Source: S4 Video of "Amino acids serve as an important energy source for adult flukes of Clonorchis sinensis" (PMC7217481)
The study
The authors collect adult liver flukes from the bile ducts of experimentally infected rats, keep them in culture solutions with different nutrients, and test which energy sources they use. One tool is MB05032, a compound made to inhibit human fructose-1,6-bisphosphatase, an enzyme of gluconeogenesis (making glucose from non-carbohydrate sources).

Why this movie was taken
It is one of eight videos comparing flukes in four culture solutions, each with or without MB05032. Here the flukes are in low glucose DMEM (5.6 mM glucose) with 20 µM MB05032, at day 5 of culture at 37°C and 5% CO2. Single panel, whole flukes under a stereoscopic dissecting microscope; four are in view. No fluorescent marker or stain is described, so the red, dark and violet colours are not stated to report anything. The matching still images are given as × 32; no scale bar, clock or frame interval is given. The untreated counterpart is a separate video.

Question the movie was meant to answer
What are the body shape and movement of the flukes under this treatment?

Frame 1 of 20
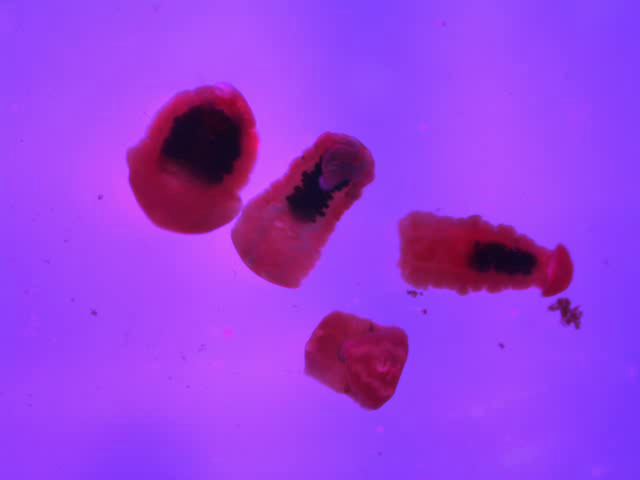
Four adult liver flukes, parasites that normally live in the bile ducts as flat, elongated, leaf-shaped worms, lie here after five days with MB05032, and their muscles hold them in different states. A fluke has no skeleton: circular, longitudinal and diagonal muscles under its syncytial tegument work against the soft body tissue to extend, shorten and bend it, while suckers grip the host. That work needs ATP, and adult C. sinensis is known to take up glucose avidly to fuel it (PMC11253919). Fructose-1,6-bisphosphatase works in the opposite direction, helping rebuild glucose from non-carbohydrate precursors; its gene is strongly expressed in this fluke (PMC3559784). The experiment asks whether blocking it affects shape and movement when some glucose is still supplied, assuming that the drug also acts on the fluke enzyme.

The largest fluke is drawn up into a broad oval, only about 1.3 times as long as wide. The one nearest the debris is instead drawn out, about 2.5 times as long as wide, with a narrow waist behind a knob-like end. The fluke between them has one end apparently folded back over itself. All three contain an opaque, lobed mass, probably the coiled uterus packed with eggs, although gut contents could contribute. The fourth, blunt and lacking that mass, may be folded or a fragment. The scalloped margin is present even on the drawn-out fluke, so it need not mean a shortened body. One frame cannot show whether these are momentary or fixed postures, and attributing them to the drug would require the untreated flukes.

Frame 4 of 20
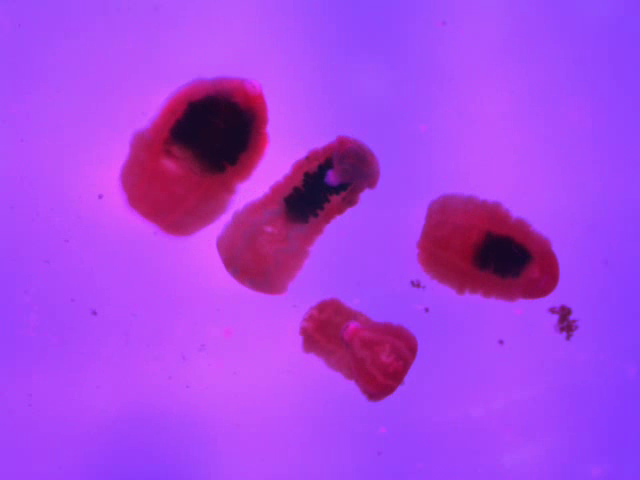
All four flukes are still changing shape under their own muscle power, so their postures are not fixed or a rigid spasm. The clearest cycle is in the fluke nearest the debris. It first stretches slightly, with a narrow waist behind its knob-like end, probably held by local circular muscle. It then shortens by about a third between one frame and the next into a broad oval and begins to lengthen again. Widening as it shortens fits longitudinal muscles squeezing a body of nearly constant volume, and its opaque mass turns from oblong to squarish, as soft contents would.

The largest fluke lengthens slowly. The middle one first shortens a little, then lengthens by about a sixth in a single frame, its folded end staying folded. The fourth pushes out one end and narrows at its middle, so its tissue is contractile whether or not it is whole. This uncovers a pale spot beside a ridged flap, possibly a sucker on a folded body. Specks elsewhere stay put, which argues against drift. Muscles therefore still have usable ATP at day 5 with the drug, probably from the supplied glucose or remaining glycogen, though the movie cannot identify the fuel.

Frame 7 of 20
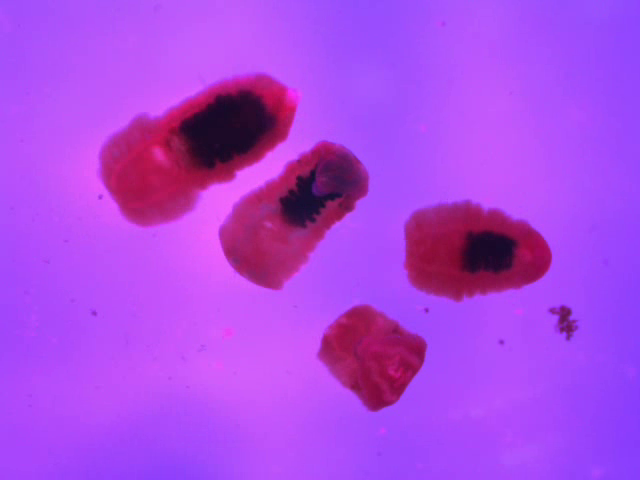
The flukes' muscles are now driving repeated cycles of lengthening and shortening, so contraction is reversible and not a single last twitch. The largest fluke stretches out with a constricted neck behind a knob-like end, probably the head with its oral sucker, recoils to a short oval, then stretches again. Circular muscle squeezing the body thin probably drives each extension, and longitudinal muscle the recoil. Its egg mass lengthens and rounds up with the body. Both ends move outward during extension, so this is stretching in place rather than crawling.

The fourth fluke shortens while the largest extends, and the one nearest the debris rounds up, then tapers again. These differing movements suggest each worm is driven by its own neuromuscular system. The middle fluke changes less, and its curled end never unfolds, perhaps a persistent local contraction. Motility clearly survives MB05032 here, but whether its vigour or extent is reduced needs the untreated flukes.

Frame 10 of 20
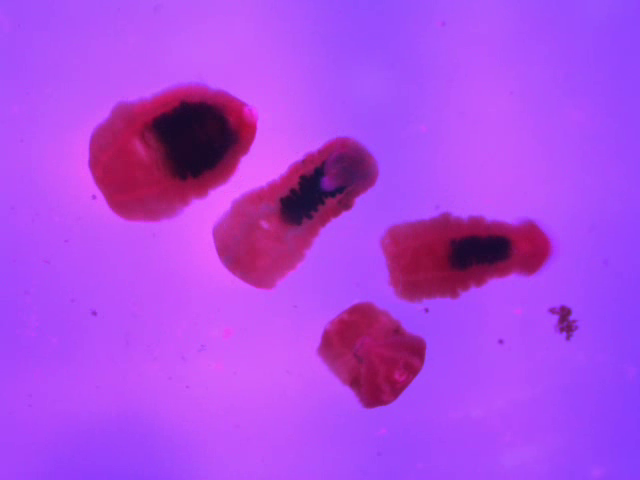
The flukes keep cycling, and the switch from short to long can be fast. The one nearest the debris first rounds into a short oval while shifting slightly away from its knob end, then abruptly stretches both ways by about a fifth, narrowing behind a knob-like end. Its egg mass changes from squarish to a slim bar. Circular muscle probably squeezes the relaxed body lengthwise, so five days with MB05032 have not abolished forceful extension.

The largest fluke recoils, pushes out its broad end, then draws in its pale-tipped end while the broad end widens. This carries the body's centre toward the broad end by roughly a seventh of its contracted length, egg mass included, so it is not purely stretching in place as it did earlier. The pale tip may be the oral sucker: the uterus lies nearer it, and in this species the testes lie behind the uterus. The shift may therefore be tail-first, a weak case for directed crawling.

The middle fluke lengthens, recoils and lengthens again with its end still folded. The fourth briefly rounds one end, showing its pale spot again, before settling back.

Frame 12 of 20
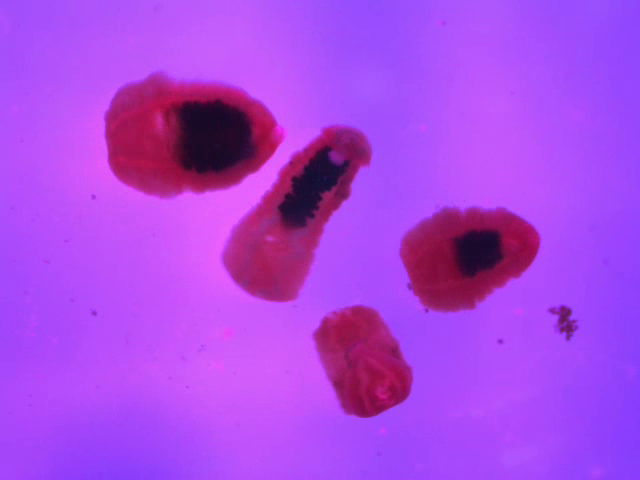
The flukes keep contracting out of step, and now they also bend. The one nearest the debris recoils quickly, drawing in both ends so that its knob and waist vanish and its egg mass goes from bar to square. It then largely holds that oval, as longitudinal muscles pulling and then keeping tension would do.

The largest fluke swings its axis and shifts, egg mass included, toward its pale tip while nearby specks stay put. This roughly undoes its earlier move, so the tail-first crawling I suggested now looks more like back-and-forth shifting without clear progress. The swing probably reflects one-sided longitudinal contraction, though suckers may also pivot it.

The middle fluke turns by about 15 degrees while it shortens slightly, then lengthens along the new axis. As it lengthens, its folded end covers less of the egg mass, and the pale spot there, perhaps the oral sucker on a head bent back over the body, draws toward the fold. That end is therefore mobile, which weakens my idea of a fixed local contraction. The fourth also turns, then narrows and lengthens, so all four still move despite MB05032.

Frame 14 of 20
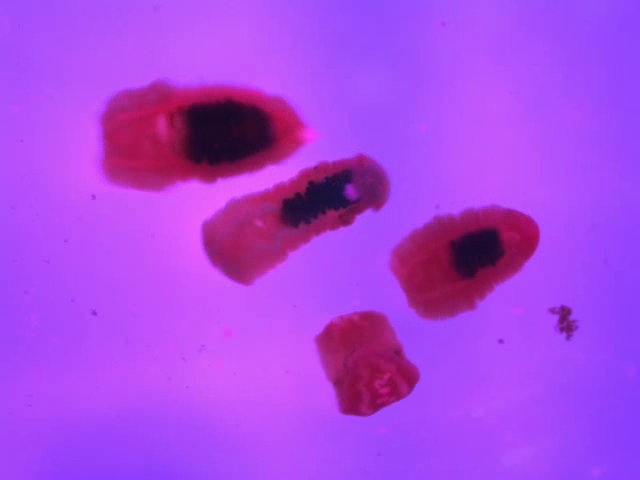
The middle fluke makes the largest movement, swinging round from steep to shallow while it shortens, then lengthening and narrowing again along the new axis. Stronger longitudinal contraction on one flank could explain the turn, with circular muscle then driving the extension. As it shortens, its folded end spreads further over the egg mass, and the pale spot stays at the fold's margin. This supports an oral sucker on a bent-back head; the head remains folded throughout.

The largest fluke first holds still, then thins and pushes its pale tip well forward while its broad end barely retreats, so most of the elongation is toward the probable head. Its egg mass lengthens with it. A pale spot behind the eggs, possibly the seminal receptacle, hardly moves, so the rear may be gripping or simply heavier.

The fluke nearest the debris stretches slightly, mainly at its broad end. The fourth shortens, and its ridges buckle near a bulging corner. With MB05032, coordinated movement persists.

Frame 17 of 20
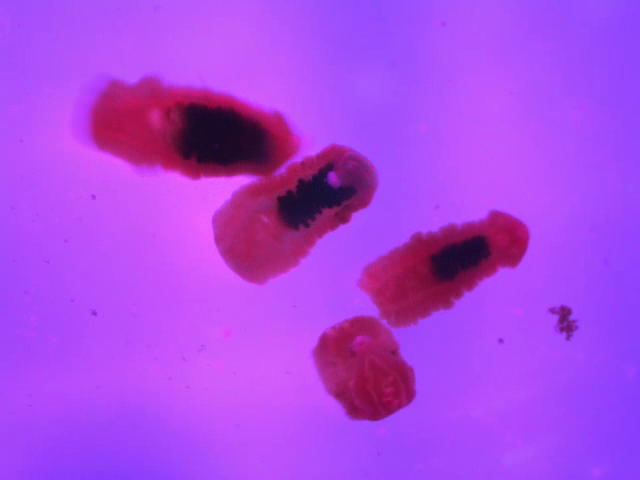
The two most active flukes each complete another stroke, and both now extend mainly tailward. The largest draws in its pale tip, then pushes out a knob with a tight neck while its trunk stays broad, so its head end can move separately from the body. In other trematodes, studied as larvae, the region in front of the ventral sucker usually has better-developed wall muscle (PMC4571110), which would allow this. The whole worm then thins and tilts, its egg mass lengthening and its rear sliding outward. This weakens my idea that the rear grips or acts as a heavy anchor; its blur suggests it is moving or lifting.

The fluke nearest the debris stays oval for a while, then abruptly stretches by more than a quarter, its egg mass becoming a bar again. Its knob end barely advances, probably because resistance differs between its ends.

The middle fluke shortens, lengthens and shortens again, head still folded. The fourth extends, then rounds up, showing again the pale spot seen in earlier cycles, possibly a sucker on a folded body.

Rapid, repeated contraction thus persists with MB05032, without clear fatigue in this recording.

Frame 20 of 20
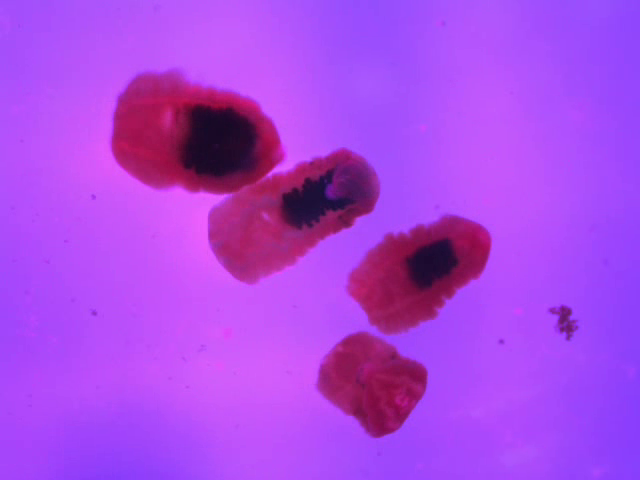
All four flukes are still contracting as the recording ends. The one nearest the debris holds its long, knobbed form for most of the interval, then abruptly pulls its probable head back toward a rear that stays put or slides slightly outward, and its egg mass shifts tailward and becomes squarish. Following its mainly tailward extension, this completes a tail-first step, larger than its earlier tailward shifts. Its egg mass now lies about half a contracted body length from where it began, perhaps because the rear grips or resists, though this does not establish directed crawling.

The largest shortens, re-extends with its hind region flared while the egg-bearing part stays narrow, then recoils into a broad oval, so body regions contract partly independently. The middle fluke thins tailward and recovers, head still folded.

The fourth stretches into an hourglass, then shortens. Its pale spot stays near the ridged flap's margin, supporting a folded worm with a sucker there, over a simple fragment.

Under MB05032 at day 5, these flukes are blunt but actively motile. In the authors' untreated low-glucose film one fluke bends vigorously and the other hardly changes its outline, and both have scalloped margins. Neither scalloping nor loss of movement can therefore be put down to the drug here.

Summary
Adult liver flukes have no skeleton. Circular muscles probably squeeze the body long, longitudinal muscles shorten it, and uneven contraction bends it, all powered by ATP. With no clock, times are frame numbers.

At frame 1 the largest fluke was short and broad, while the one nearest the debris was drawn out with a knobbed end; all four were visibly contractile by frame 4. The largest stretched into a long form with a constricted neck at frame 5, about 1.5 times its shortest length, and later recoiled and re-extended several times, ending broad at frame 20. The fluke nearest the debris alternated between a short oval and a knobbed form about 1.5 times longer, with abrupt strokes at frames 2–3, 9–11, 16–17 and 19–20. The middle fluke cycled over a smaller range, turned one way at frame 11 and back further by frame 14, and kept its probable head folded over its probable egg-filled uterus. The fourth, probably folded, repeatedly changed outline. The flukes moved out of step, and egg masses deformed with their bodies. Muscles therefore still had usable ATP after five days with MB05032, but the fuel supplying it cannot be seen.

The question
The movie clearly describes these four flukes: blunt, often short and scalloped, two apparently folded, but all actively motile. Frames 5 and 20 show the largest long and rounded; frames 10–14 show turning. Movement is mostly cycling in place, with some displacement. Blocking fructose-1,6-bisphosphatase, if MB05032 does so in the fluke, has not abolished movement with 5.6 mM glucose present.

The authors' untreated low-glucose film shows two flukes with pointed heads and scalloped margins. One hardly changes outline; the other bends, folds and reopens vigorously. The treated worms thus show no obvious loss of movement, but two worms against four, without a clock, cannot exclude a modest change. The blunter shapes could reflect the drug, handling, folding or differences between worms. Deciding needs more worms and a known frame rate.

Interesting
1. The fluke nearest the debris moves tail-first in stages, its egg mass ending about half a contracted body length from its start (frames 4, 9, 14, 20), while the largest makes little net progress. Extending and recoiling against unequal grip could produce this. The shift is certain; directed crawling is a guess. Track both ends and suckers in many flukes on different surfaces.

2. That fluke's margin is scalloped both when long (frame 1) and when short (frames 12, 20), and untreated flukes in low and high glucose are scalloped too. Shortening alone and MB05032 are therefore both unlikely causes; ordinary wall folding or long culture could explain it. Confidence is moderate for the pattern, low for the cause. Compare freshly collected and cultured worms, relax muscles with an anaesthetic, and examine the tegument by electron microscopy.

3. The middle fluke keeps its head folded through every cycle, though the fold shifts (frames 1, 12, 14, 20). An untreated fluke in low glucose also folds up but reopens within a frame or two. Sucker attachment to its own body, adhesion or regional muscle tone could hold the fold here. The persistence is clear; the cause is unknown, and one worm cannot implicate the drug. Gently unfold it and see whether it refolds, with and without an anaesthetic.

